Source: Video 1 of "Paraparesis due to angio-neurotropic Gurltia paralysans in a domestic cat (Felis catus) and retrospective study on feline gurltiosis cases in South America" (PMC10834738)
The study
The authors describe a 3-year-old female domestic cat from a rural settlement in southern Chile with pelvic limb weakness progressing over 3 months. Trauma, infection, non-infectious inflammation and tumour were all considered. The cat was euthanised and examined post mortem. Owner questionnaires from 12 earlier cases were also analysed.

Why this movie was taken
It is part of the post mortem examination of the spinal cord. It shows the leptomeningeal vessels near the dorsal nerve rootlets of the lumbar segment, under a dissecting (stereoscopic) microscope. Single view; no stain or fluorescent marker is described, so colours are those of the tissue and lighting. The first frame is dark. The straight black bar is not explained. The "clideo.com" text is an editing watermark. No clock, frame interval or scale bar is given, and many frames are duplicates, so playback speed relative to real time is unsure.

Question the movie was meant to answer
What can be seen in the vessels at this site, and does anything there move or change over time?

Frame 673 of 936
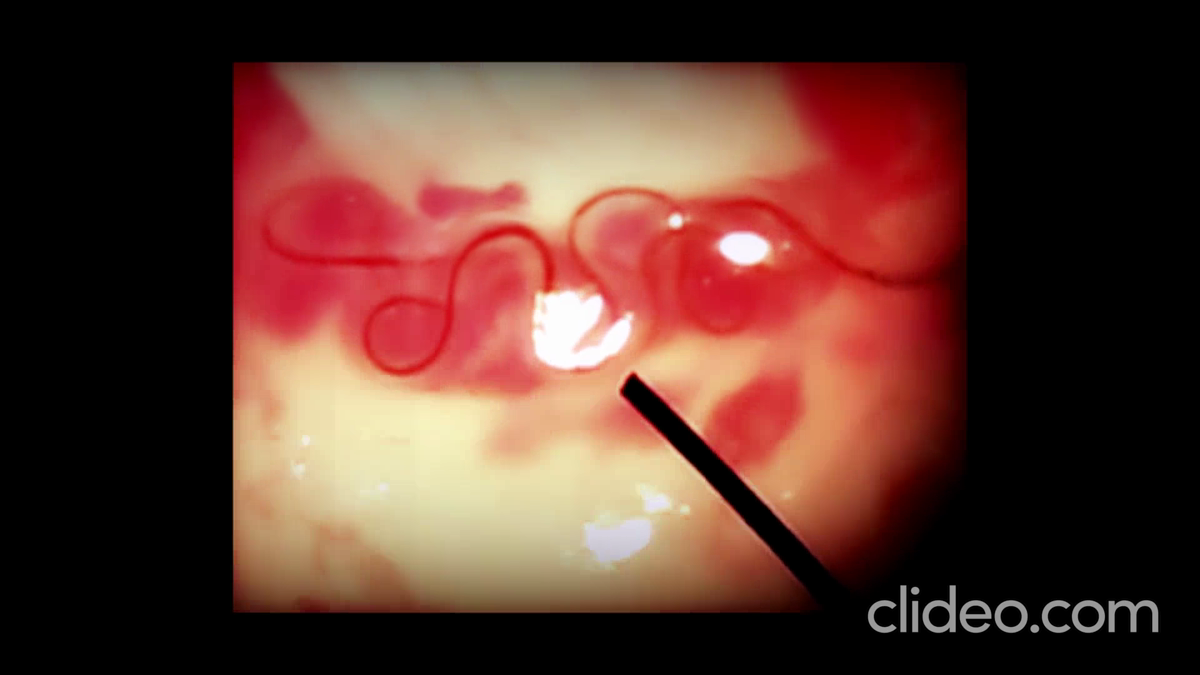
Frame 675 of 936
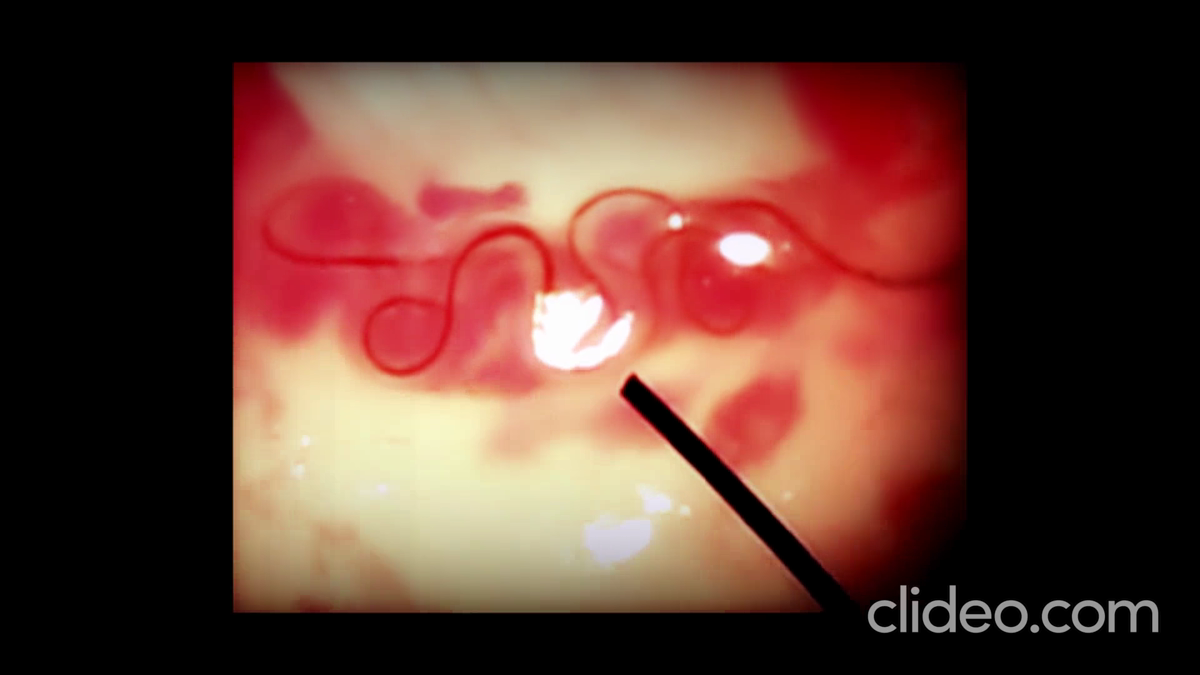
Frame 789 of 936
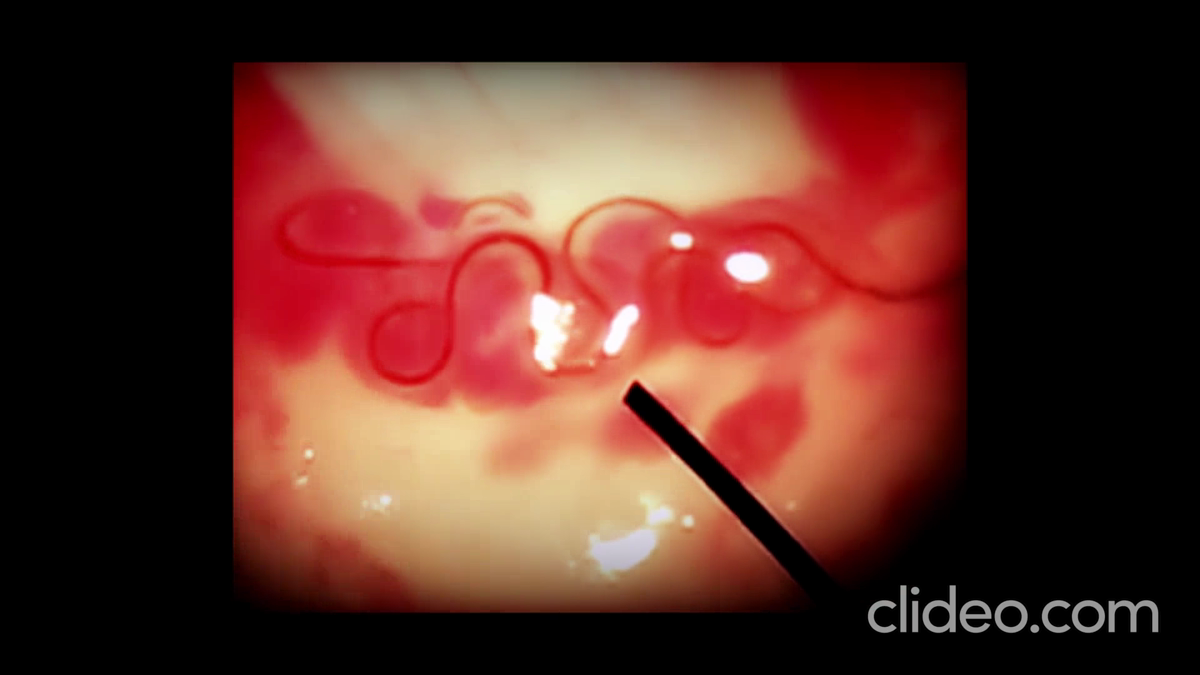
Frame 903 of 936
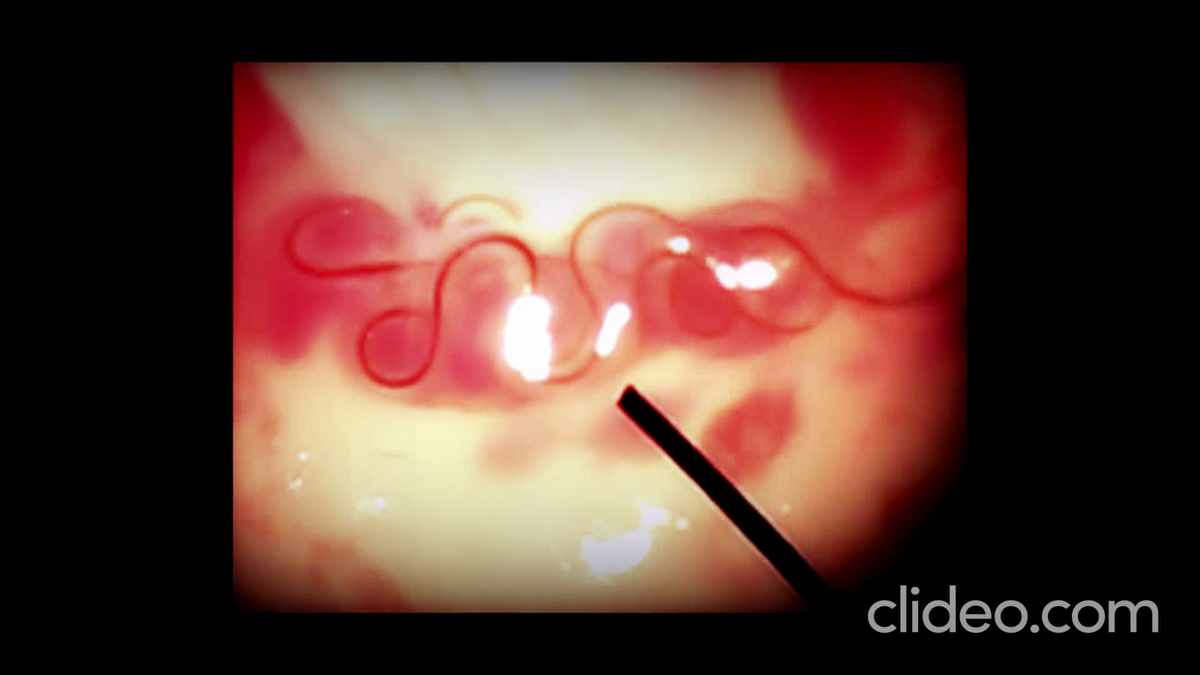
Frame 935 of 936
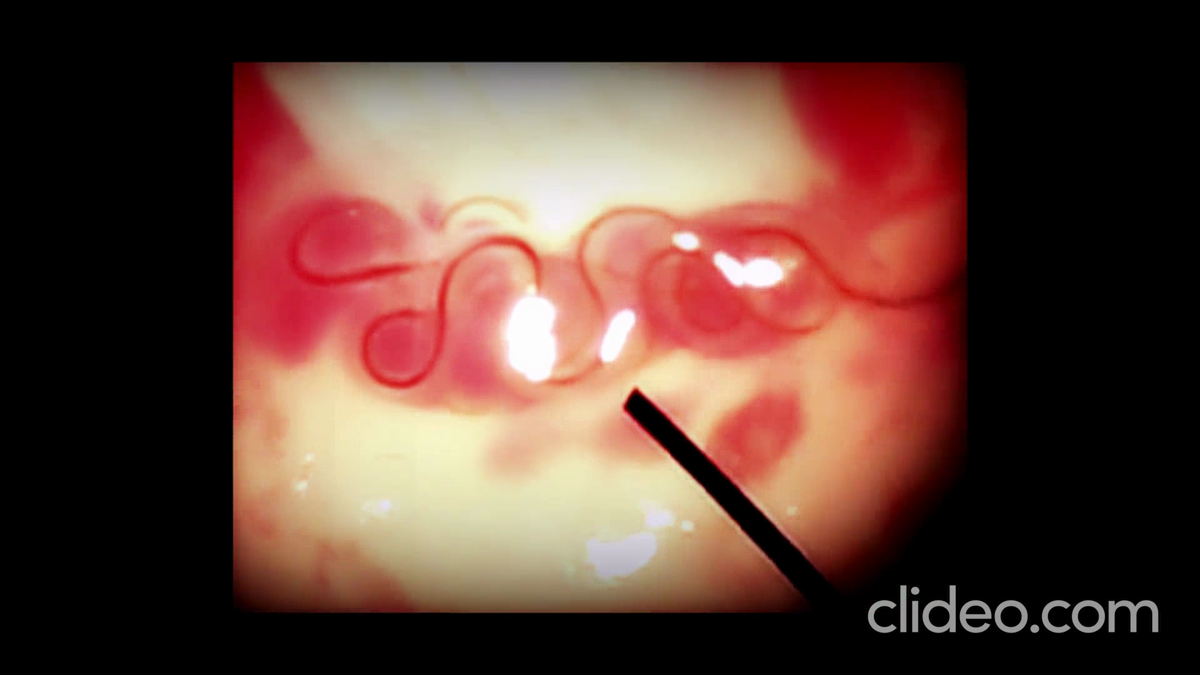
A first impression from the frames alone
A pale arc emerges and divides a separate blood patch. Seen: the patch is a continuous dumbbell at 728. By 780 a pale, thin-edged arc concentric with the arch crosses it, and by 857 only remnants remain on either side. Inference: a buried body segment, or a vein wall stretched over one, is pressing blood aside. The upper limb of the outermost loop fades from view toward this area, so the arc could be its hidden continuation or a second worm. This would show that the worm mechanically displaces blood beyond its obvious coils.

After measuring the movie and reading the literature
Hidden worm loop appears beside visible coils
Near the end of the movie a new thin arc with the colour and thickness of a worm rises across a small blood-filled patch beside the visible coils, and redness along its path fades, most likely because a previously hidden stretch of worm moved there.

What could not be tested comes first: there are no sections beneath this spot, no second movie, and no bare vein wall whose colour could be compared. This is one event in one specimen.

The movie shows thin roundworms coiled in a congested vein on a cat's spinal cord after death. The finding concerns a small bar of blood just above one coil.

The observation stands. The bar is unbroken in sampled frames from 33 to 745. A pale line forms beneath it, a dark band appears at its lower edge near 751-757, and an arc then crosses it, leaving blood on both sides and a small red lens inside the curve. With frames aligned to fixed tissue, the arc crown rises 15 pixels between 761 and 841 and stops, while the visible arch moves 7. Redness at the bar's centre falls from 0.71 to 0.23 between 741 and 837, while its left lobe stays near 1.0. After 845 brighter light pales everything, so the reader's final 'remnants' overstate the loss.

What is the arc? Undoubted worm on pale tissue absorbs blue more than green (median ratio 1.50). In 36 of 36 frames from 773 to 843 the arc does too (median 1.51). Thick blood gives 0.44-0.72, faint blood up to 1.05, and simulated thin blood with strong colour blur up to 0.86. Width also matches. I favour a hidden length of worm bowing outward, at about 75%. Against this, the ratio is only about 1.0 while the arc overlaps blood (757-771) and exceeds the worm's after 845, and the red lens sometimes reads high. A stretched vein wall or membrane is the main rival: the arc is roughly concentric with the arch and stops when it does.

That the arc continues the outermost hairpin is not established. The hairpin retracts on a different timetable, and a faint straight trace of its limb still runs toward the arch, as in the published still.

Whether blood was pushed along the vein, the vein was flattened, or a worm merely lies across it is undecided. With no circulation, nothing follows for flow in life.

The paper reports moving adults in these veins and shows worm profiles in vessels, but not this event. The nearest other Gurltia paper opened, PMC8781038, infers vessel obliteration and migration damage from fixed tissue. Live worm motion is known in filariae. What is left as new is a modest detail: one hidden loop emerging, with local loss of redness.

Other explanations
Vein wall or pial fold stretched outward by the visible arch (about 19%). For: roughly concentric, both stop near frame 841, pale line first, red lens inside. Against: the gap to the arch widens 33 to 41 px, and colour and width match a worm. Its colour has no control in the field, so it is not excluded.
Thin rim of squeezed blood (about 3%). For: starts at the lower edge of the blood, with a ratio near 1.0 there. Against: ratio about 1.5 in 36 of 36 later frames against at most 1.05 for faint blood and 0.86 for simulated thin blood.
Focus, lamp or drift artefact (about 3%). For: light changes, strongly after 845. Against: the line translates in registered kymographs before those steps, fixed-tissue sharpness fluctuates without a step at onset, and the left lobe keeps its redness.
Sub-question, arc as the continuation of the outermost hairpin limb (about 30% within the worm reading). For: the hairpin tip retracts about 35 px (x 261 to 296, frames 641-929). Against: it moves before and after the arc does; a faint straight trace of the limb still runs toward the arch at y about 262 while the arc exists; Figure 3A shows the limb passing straight under the bar.

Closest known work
Nearest: PMC10834738 (source, opened in full): same specimen, moving adults in these veins; this particular loop and the clearing of the patch are left as new.
PMC8781038 (passages opened): dilated, tortuous meningeal veins; vessel obliteration and blood stasis assumed to harm the cord, migration within vessels suggested as a cause; fixed tissue only.
PMC9324590 (passages opened): submeningeal congestion and a motile adult in a cat's eye; the returned passages describe no motion in spinal veins.
PMC7694988 (passages opened): adults recovered from subarachnoid vasculature, thrombi; no motion in the passages returned.
PMC1079913 (passages opened): live filariae moving in nodules by ultrasound, and cites the 'filaria dance sign' in lymphatic vessels; other worms and tissues, no displaced blood.
PMC5398158 (abstract opening only, not opened): Angiostrongylus costaricensis vascular histology.

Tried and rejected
First registration used templates in the black border and on a saturated glint; discarded, redone. Blood-area counts after frame 845 rejected because everything pales with the light. The fixed lower-right blood patch failed as a redness control, its value varying with light (90th percentile 0.6-2.0), so the left lobe was used. One colour control, at x 760, y 430, gave impossible densities because its reference point fell on the black bar; dropped. A join between arc and hairpin limb was looked for and not seen.

